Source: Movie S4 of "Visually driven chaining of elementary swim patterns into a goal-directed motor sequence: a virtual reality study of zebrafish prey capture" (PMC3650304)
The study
The authors film zebrafish larvae hunting single paramecia, then show artificial prey to partly restrained larvae in a closed-loop setup, to study how visual input relates to swimming and eye movements.

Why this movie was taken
It is an example recording from the closed-loop setup. One larva (6-8 days post-fertilization; wild type or nacre, not stated which) is held by a thin agarose collar around the ear and swim bladder, leaving eyes and tail free to move. Bottom panel: the larva under infrared dark-field illumination, without fluorescent markers. Top panel: the computer-generated stimulus, overlaid afterwards: a small white rectangle (the target) on a black background with gray rectangles. A position sensor monitors the tail; when it detects a swim, the computer can shift target and background together and change the target's size and speed. Recorded at 500 frames/s and played at 60 frames/s according to the caption (slowed about 8-fold); many frames in the file are repeats. No clock or scale bar.

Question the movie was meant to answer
How, if at all, do the larva's tail and eyes move in relation to the target and its changes?

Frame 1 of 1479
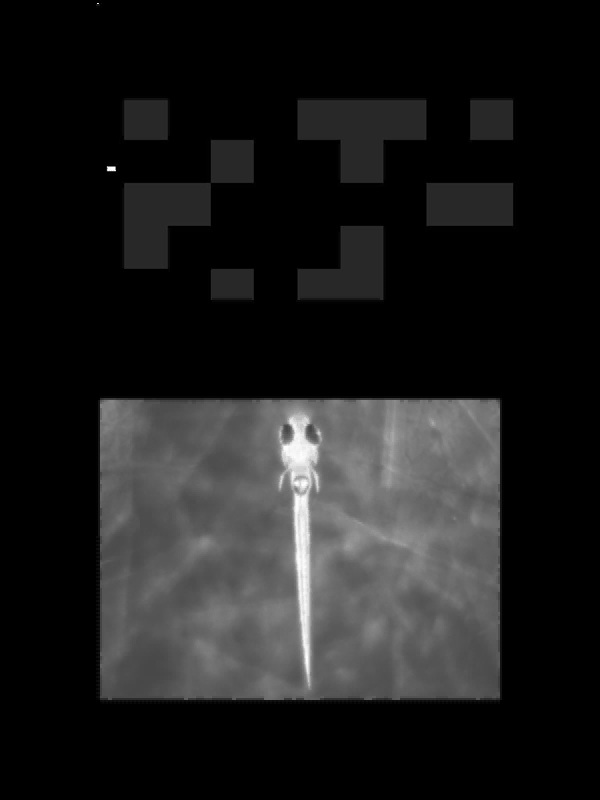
The larva is at rest: its tail hangs nearly straight behind the swim bladder with only a slight lean at the tip, so neither side of the trunk muscle is bending it. The pigmented eyes are not symmetric: the right eye is already turned inward, tilted about 40° to the body axis against about 20° for the left. The pectoral fins sit near the flanks. The small target lies far to the larva's left, presumably in the left eye's peripheral field if the overlay is aligned with the fish.

In zebrafish larvae, each eye's retinal ganglion cells project to the opposite optic tectum [PMC6884480], where some neurons prefer small moving objects. Tectal output reaches the hindbrain, whose reticulospinal neurons drive the spinal circuits for alternating or one-sided tail bending. Free larvae begin a hunt by converging the eyes, which widens binocular overlap ahead, and turning toward prey in discrete bouts.

Here the agarose collar keeps the head from turning, so a bout cannot bring the target closer by itself; the computer must supply that visual consequence by shifting target and background. The experiment asks whether the larva treats this rectangle as prey, bending its tail toward it and converging its eyes. One still frame cannot show whether it has detected the target yet.

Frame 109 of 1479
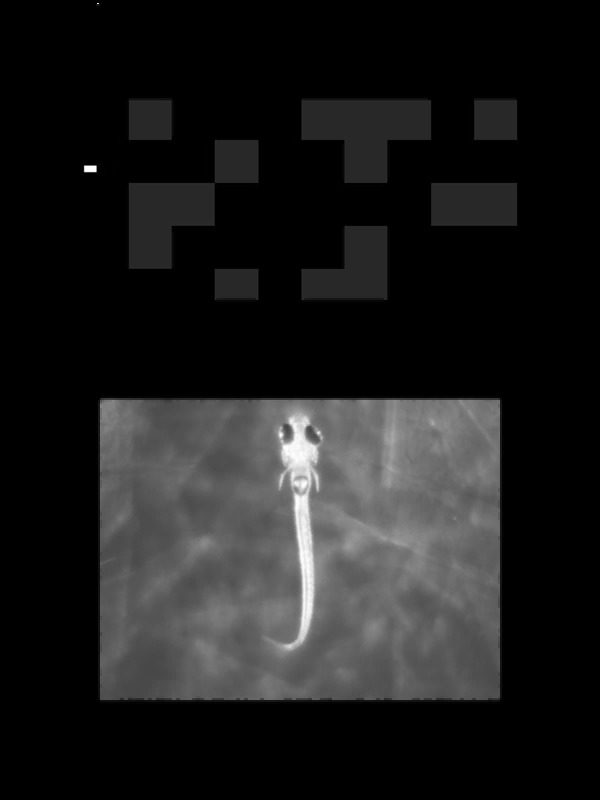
The larva breaks from rest into a one-sided bout with the features of an orienting turn toward the target. While the target drifted further to its left, the tail stayed straight. About 40 ms ago, if the stated slowdown holds, the tail began to bend; its caudal third swept nearly 60° left and the bend moved toward the tip, which is now hooked sharply left while the rostral tail stays nearly straight. This resembles the J-turn free larvae use to reorient toward prey, unlike a large whole-body escape bend. Caudal left myotomes are probably contracting more strongly than the right, driven by a lateralized tectal-to-reticulospinal command.

Both eyes swing left with the tail: the right eye rotates nasally by about 6°, starting within about 6 ms of the first bend, and the left eye turns slightly outward. That fits a leftward gaze shift accompanying the turn rather than convergence, so visual and motor systems appear to be engaging together.

By now the background has begun to shift right and the target has enlarged about 1.5-fold, as a leftward turn and approach would produce, so the loop has probably registered the swim. Until then the target's own drift carried it left.

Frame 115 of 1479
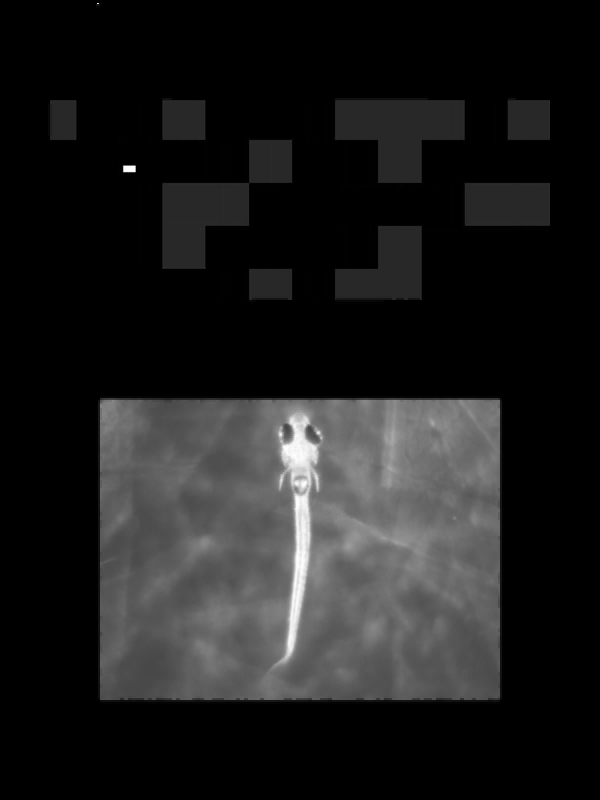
The larva is ending the hooked phase of its left turn: the tip unfurls and points back and left, while the middle of the tail, which had bowed right, swings left. The caudal left myotomes are probably relaxing, with elastic recoil, water resistance or right-sided contraction opening the hook; dark-field imaging cannot separate these. The tail stays left-biased, with no clear rightward counterstroke yet.

The right eye holds its inward angle, so its nasal rotation outlasts the peak of the tail hook and its oculomotor drive is probably sustained, while the left eye begins to return from its slight outward swing.

The loop is now clearly answering the bout: target and background sweep right together, simulating a left turn that brings the target nearer the midline. The target moves slightly farther than the background, so its earlier leftward drift no longer shows. Only about 12 ms of real time has passed, probably too little for this new visual feedback to have caused the unhooking.

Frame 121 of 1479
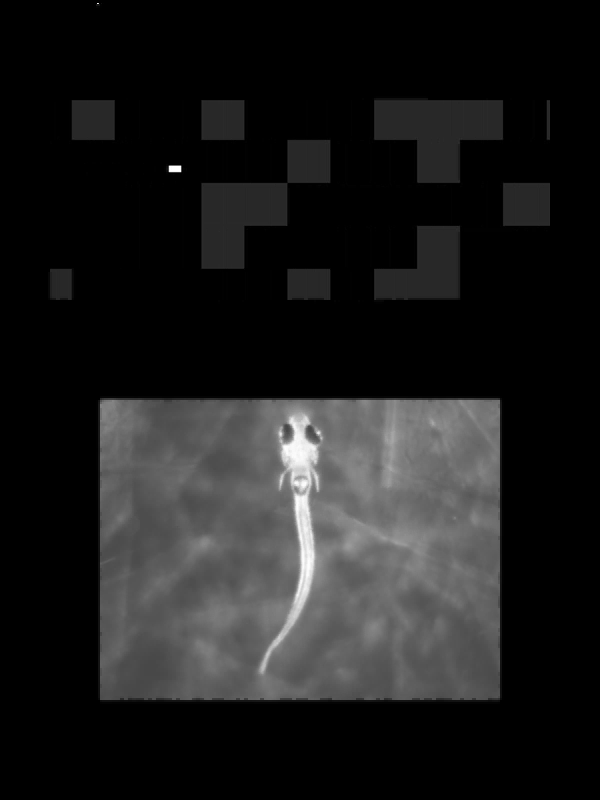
The larva is still in the leftward bout: the small tip hook has given way to a broader undulation. The rostral tail and middle of the tail swing right, while the caudal third sweeps left and the very tip straightens back. This makes a gentle S-shape, with the main left-concave bend now in the mid-to-caudal tail. So my earlier "ending" was premature: the hook opened, but left bending continued over a longer stretch. More left myotomes are probably recruited, with right-sided rostral activity or passive water loading possibly shaping the front of the S.

The right eye stays rotated nasally while the tail changes shape, and the left eye is back near its resting angle. The two eyes therefore no longer share one leftward shift.

The loop keeps simulating a left turn, carrying target and background right. The target again outpaces the background and nears the midline, but its size is unchanged, so no further approach is displayed. In other work, visual feedback alters a larva's swimming only about 220 ms after it changes [PMC8602262], so this bend is probably still driven by the original motor command.

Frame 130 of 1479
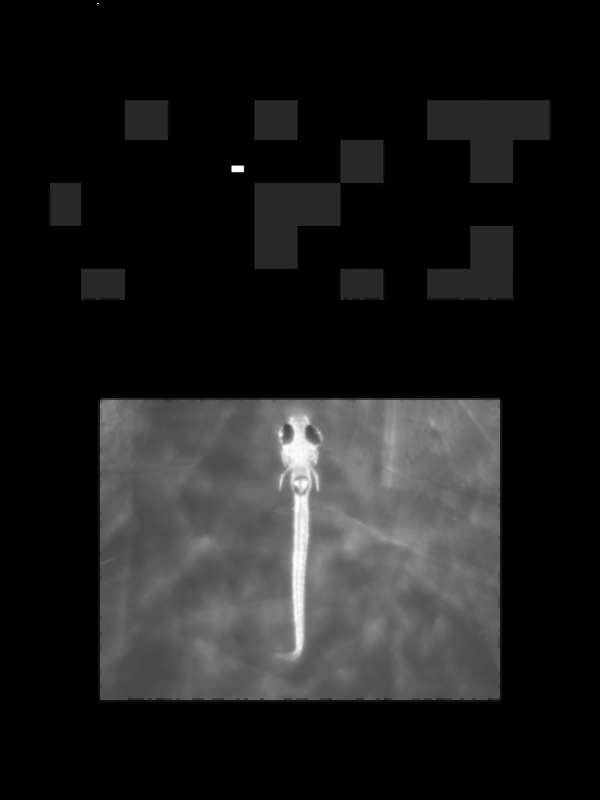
The larva completes a second left-sided tail cycle: the bend that lay in the mid-to-caudal tail travels toward the tip while the tail in front of it straightens, ending in a sharp left hook much like the first. The broad bend was therefore probably the start of a new caudally travelling wave, rather than the first hook's contraction spreading over more myotomes.

In other work, spinal circuits activate myotomes in head-to-tail sequence, and orienting turns toward virtual prey consist of repeated bends to one side [PMC4386024]. Here the hooks recur about 40 ms apart, assuming the stated slowdown, with no comparable rightward hook between them. That suggests a rhythmic swim circuit with a sustained leftward bias, though water forces also shape the moving bend.

The right eye stays rotated nasally and the left has settled at its resting angle, so a small gain in convergence remains after the leftward gaze shift. The loop sweeps target and background right at an even rate, whatever the phase of the tail beat, so the simulated turn does not copy each stroke. The target comes closer to the midline, still on the left and unchanged in size.

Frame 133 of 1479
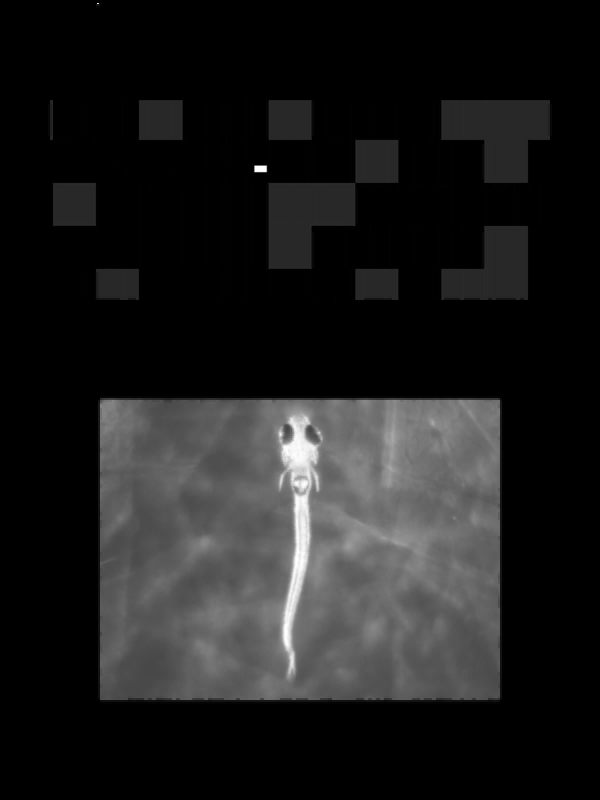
The larva whips its tail out of the second left hook and probably begins a third left-biased beat. Within about 6 ms, if the stated slowdown holds, the tip straightens backward and the tail becomes S-shaped: the middle bends concave to the left and carries the caudal third leftward, while the end curves slightly the other way. A similar S preceded the last hook, which supports a repeating, tailward-travelling wave. Left mid-tail myotomes are probably contracting as the caudal ones relax. The reverse curve at the end could be right-sided activity, but a flexible tip lagging in water would look the same.

The eyes keep their positions, so the tail beats cyclically while oculomotor drive seems steady.

The loop still displays a left turn. The target again moves farther right than the background, nearing the midline at unchanged size. This mismatch means that rotation common to both does not account for all its movement.

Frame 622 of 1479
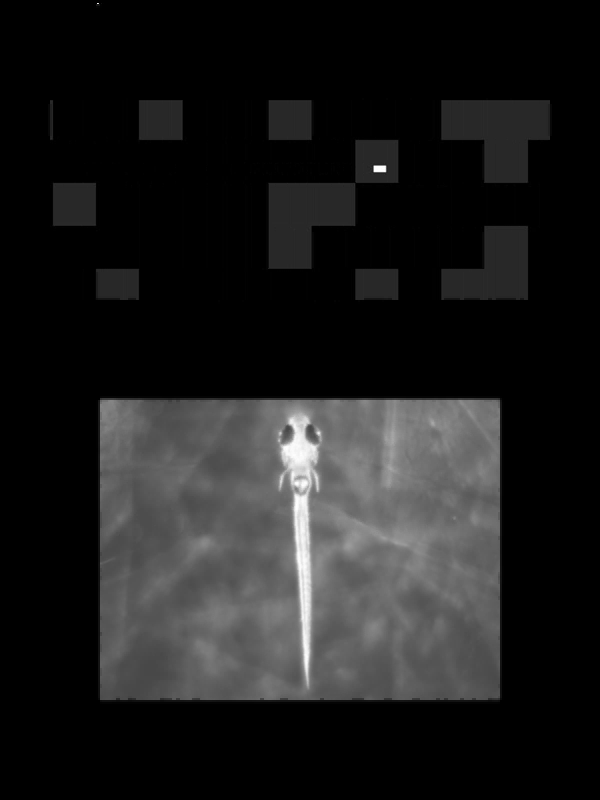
The larva carries its left bout through four more beats, for about 120 ms if the stated slowdown holds, before resting for roughly 0.85 s. The left hooks recur about every 30 ms and shrink steadily, the caudal sweep falling from about 35° to 15°, and small rightward swings of the caudal tail appear between the later ones. Left-biased drive is probably fading while the spinal rhythm runs on. The background stays fixed throughout, even during these beats, so the loop returned one simulated turn early in the bout and did not follow each stroke. The tail then lies almost straight and still.

The target, at unchanged size, drifts right at a steady pace, crosses straight ahead about 350 ms into the interval and enters the right side of the visual field. This drift is several times too slow to explain how the target outpaced the background earlier.

Through the rest the right eye stays nasal, and both eyes creep rightward by only about 2°, so they do not follow the target. At the very end, with the tail still straight, the left eye starts to rotate sharply nasally. That may be the start of a convergent saccade, the eye movement that opens hunts in other work [PMC4386024]. More than 600 ms after the crossing, no tail turn has followed.

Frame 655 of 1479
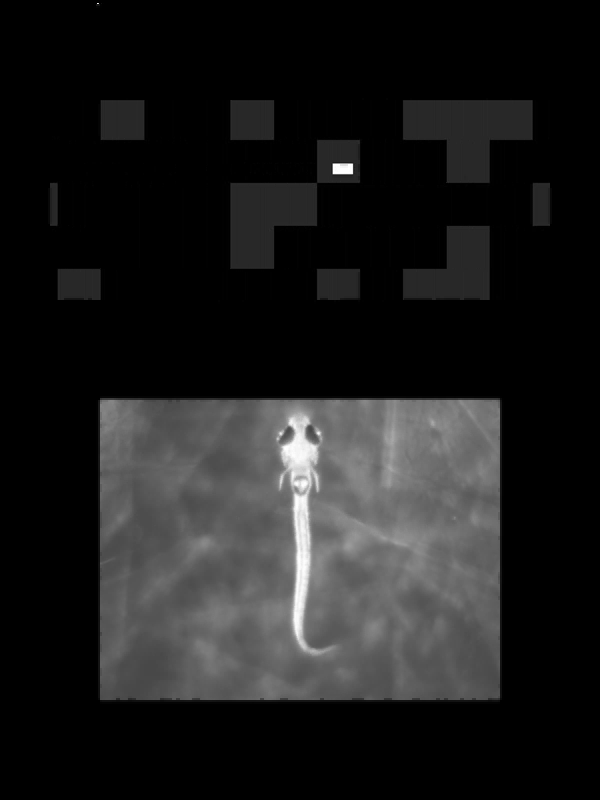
The larva launches a second bout, now turning right toward the target, in near mirror image of the first. The earlier left bias was therefore not a fixed side preference, although this turn comes over 600 ms after the target crossed straight ahead. Right mid-tail myotomes probably contract first: the caudal tail sweeps right with its tip lagging, then curls into a right hook. The tail opens into an S and hooks right again about 30 ms later, if the slowdown holds, without a leftward hook between. This fits repeated J-turn beats under a spinal rhythm biased by a descending command, probably now from the left tectum, which receives right-eye input.

The left eye rotates nasally by almost 20°, its movement starting just before the tail's. The right eye first turns outward by about 5°, then swings back in, so both end strongly converged. In other work, biphasic convergent saccades have this form, one eye moving briefly outward first [PMC7618497], and the eye opposite the prey rotates more [PMC4386024]. This makes entry into a hunting state likely.

Roughly 35 ms into the bout, the loop responds: the background and target shift left, toward straight ahead, and the target enlarges, simulating a right turn and approach. The first hook precedes this feedback, so feedback cannot have triggered it.

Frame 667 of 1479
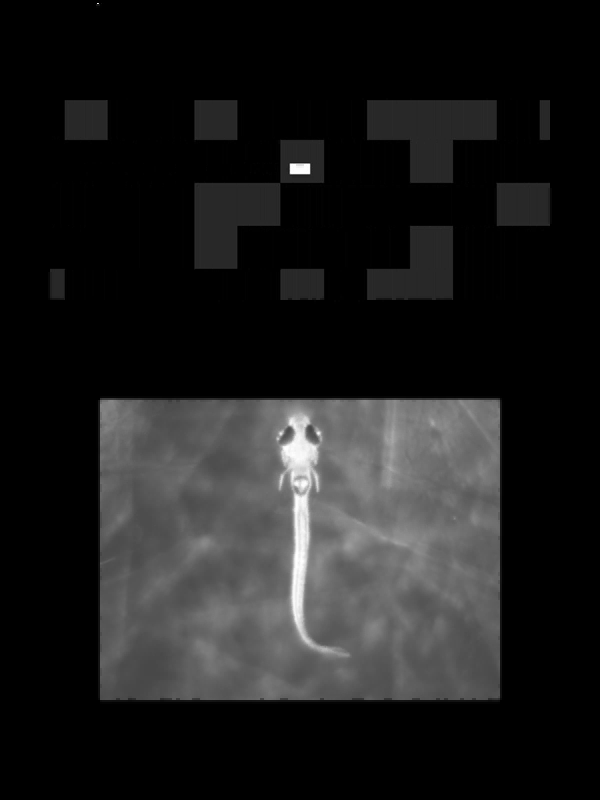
The larva drives a third beat of its rightward bout, so the turn command outlasts two hooks. The old right hook whips straight as the mid-tail swings right, with the tip trailing left. The right bend then travels tailward until the caudal third curls right again. Right myotomes probably contract in head-to-tail sequence under a sustained right-biased descending drive. The brief left curl at the tip is probably passive lag in water, though weak left-sided activity is possible. The new hook forms within about 24 ms, if the slowdown holds, and its caudal sweep is shallower than in the two before, about 40° against about 50°, so the right bias may be weakening.

Both eyes hold their inward positions, consistent with steady convergence drive during cyclic tail motion.

The loop continues its simulated right turn, sweeping background and target left until the target lies straight ahead, unchanged in size. The target outpaces the background by about a sixth, the same proportion as in the first bout's rightward shift, so the excess probably belongs to the display rather than to a reversal of the target's own drift. The turn simulated for this head-fixed larva has therefore centred its target, as a free larva's orienting turn would.

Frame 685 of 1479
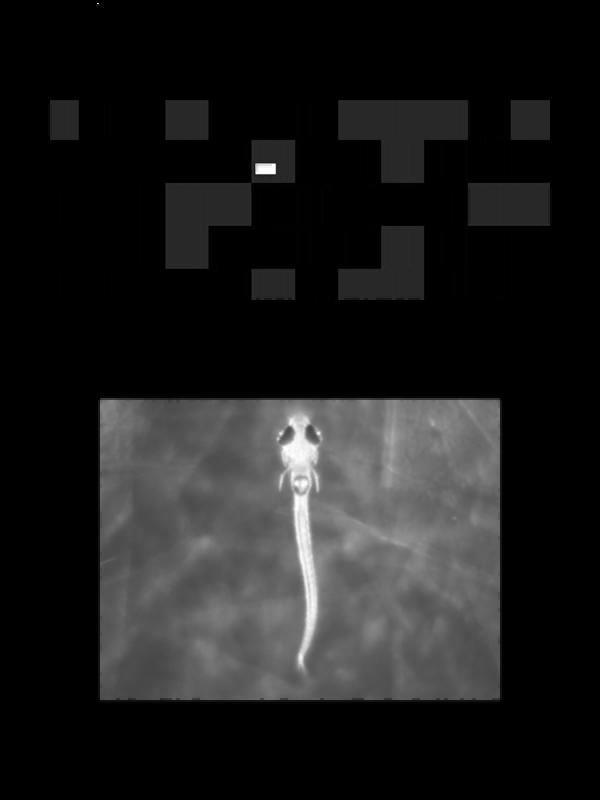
The larva adds a fourth right-biased beat even though its target has now crossed to the left of straight ahead, so the bout is probably running on its original command. The broad hook whips out, the mid-tail swings right with the tip trailing left, and the bend travels tailward into another right hook before the tail opens again. The beats recur about 25-30 ms apart, if the slowdown holds, with no comparable left hook. Descending drive therefore probably remains right-biased, since visual correction in larvae usually takes longer than this interval of about 36 ms.

Both eyes stay inward, consistent with sustained convergence rather than a new gaze shift.

The loop carries the scene past centre, so the centring I described was only momentary. The background stops partway through the interval while the tail still beats at full strength, which argues against a missed weak beat. The target halts about as far left of straight ahead as it did after the first bout, although it began on the opposite side, so the program may return it to a set place whatever the size of the turn. It then creeps rightward under its own drift.

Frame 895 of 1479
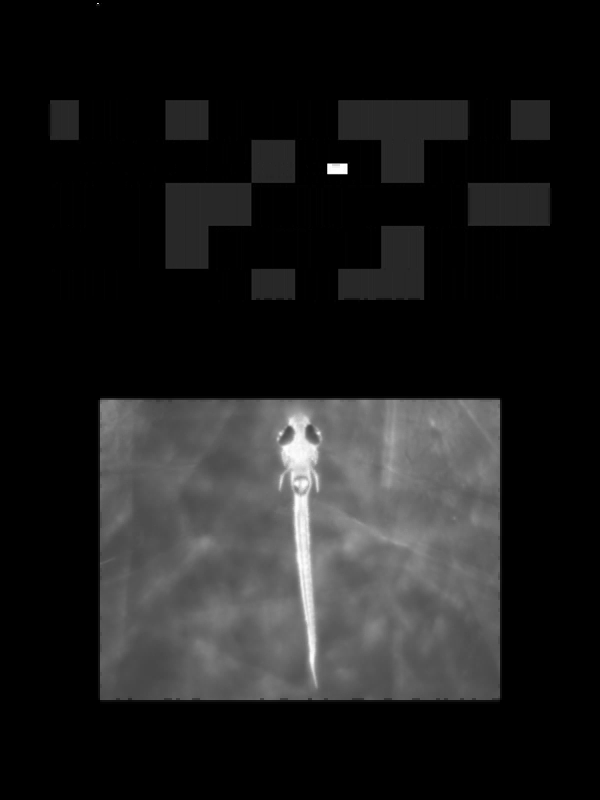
The larva has stopped its rightward bout and rests between bouts for most of about 420 ms, if the slowdown holds. After the last beats the tail settles nearly straight with a slight right lean, which eases slowly toward the midline. That is far slower than the 25-30 ms beats, so the right-biased spinal rhythm has probably shut off, leaving falling muscle tone or passive recoil. The fixed background agrees that the loop registers no swim. A faint bend in the caudal tail at the end is too small to call a new bout.

Both eyes stay rotated inward and do not visibly track the target as it drifts steadily right at unchanged size, passing straight ahead midway. Convergence has therefore outlasted a second bout, strengthening the idea of a sustained hunting state with intermittent tail commands. The target now lies to the right again, but this crossing has not yet evoked a clear turn. As before, a delayed response remains possible.

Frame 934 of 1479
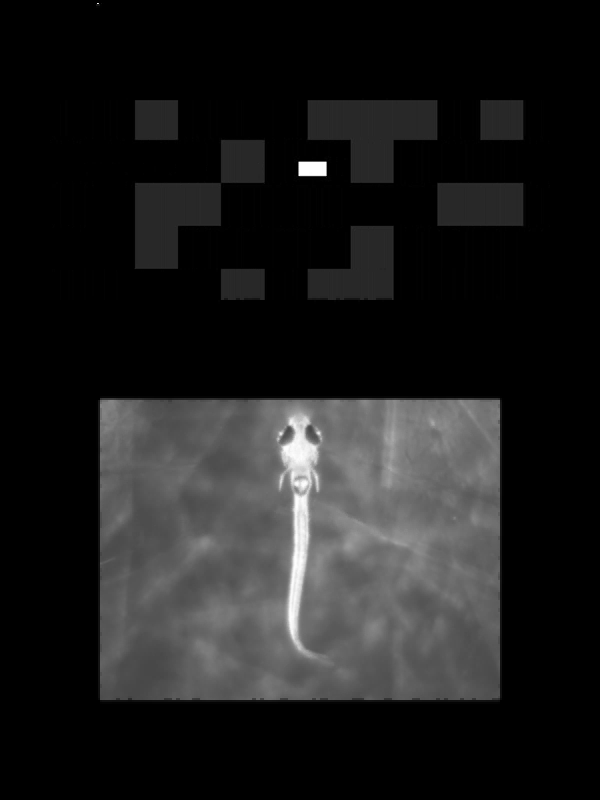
The larva launches a third bout, again toward its target, about 190 ms after that target crossed to its right, if the slowdown holds. The faint caudal bend I left uncalled was probably its beginning. The caudal tail sweeps right with the tip trailing, then curls into a right hook. It opens into an S and hooks right twice more, about 26 ms apart. Between hooks the caudal third crosses about 10° left of the body axis and the tip flicks farther left, against 25-35° to the right. This fits another right-biased J-turn, with right myotomes probably contracting head-to-tail under renewed drive from the left tectum via the hindbrain. The first sweep is shallower than in the second bout, whose target lay farther to the side.

Both eyes stay inward without an obvious new step, so this turn probably arises within an already converged hunting state.

The loop responds only after the first hook has formed and opened, about 50 ms after onset. It then shifts target and background left by similar amounts and enlarges the target in steps, simulating a turn and approach. The target now lies just right of straight ahead.

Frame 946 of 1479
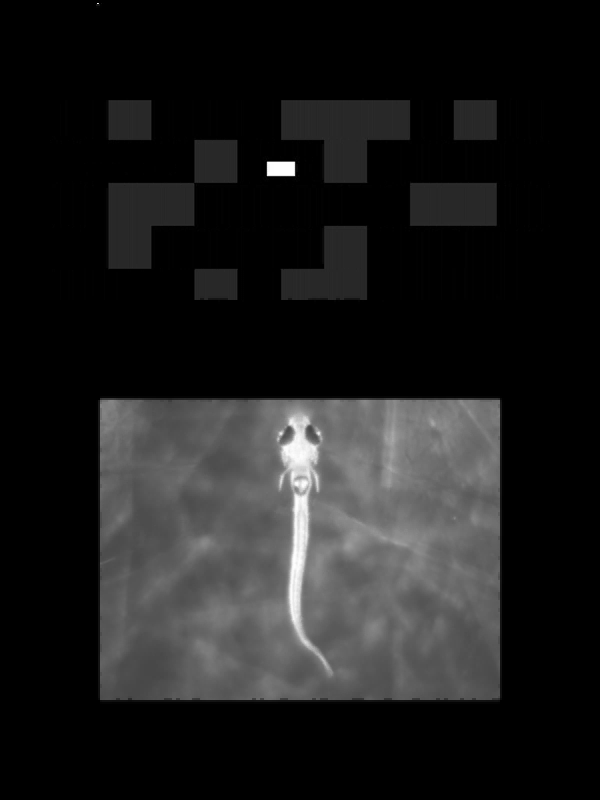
The larva drives at least one more right-biased beat, roughly the fourth of this bout, even as the target passes from just right of straight ahead to the left of it. The old hook whips open and the mid-tail swings right with the tip trailing left. The right bend then moves tailward until the caudal tail is deflected right again, all within about 24 ms if the slowdown holds. The tip is less curled than in the preceding hook, so the beat may be weakening or still tightening.

As in the second bout, right-biased spinal drive outlasts centring. That is probably because the original command runs on faster than new visual input can revise it. Both eyes hold their inward positions.

The loop keeps shifting target and background left without further enlargement, so it simulates turning but no more approach. The target gains on the background by about a sixth, the same proportion as in the earlier shifts in either direction, so this need not be its own drift. The simulated turn alone would have carried it past centre.

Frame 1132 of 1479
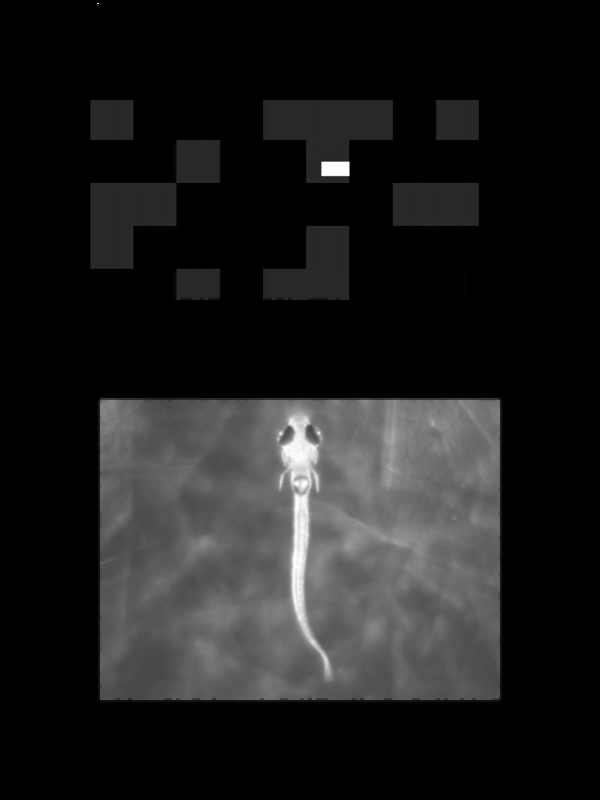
The larva finishes its third bout, rests, then starts a fourth, again bending right toward a target that has crossed to its right. The shallow deflection I left open did not mark fading drive: three more right hooks follow, two of them full beats and the last weaker, over about 90 ms if the slowdown holds. The caudal tail swings left of the body axis between them. The tail then lies almost straight with a slight right lean for roughly 240 ms, so the spinal rhythm has probably shut off.

The loop's shift ends early, well before the beating does, with the target again about as far left of straight ahead as after the first two bouts. The larva's overshoot is thus probably set by the program rather than by how long the tail beats. During the pause the target, at unchanged size, drifts right past straight ahead against a fixed background. About 130 ms after this crossing the caudal tail sweeps right with its tip trailing, much like the openings of the two previous bouts, probably as right mid-tail myotomes contract first. The loop shows no response yet, so the target's drift, rather than simulated turning, probably prompts this command.

Both eyes stay inward without visibly tracking the crossing, fitting one sustained hunting state issuing discrete, target-directed turns.

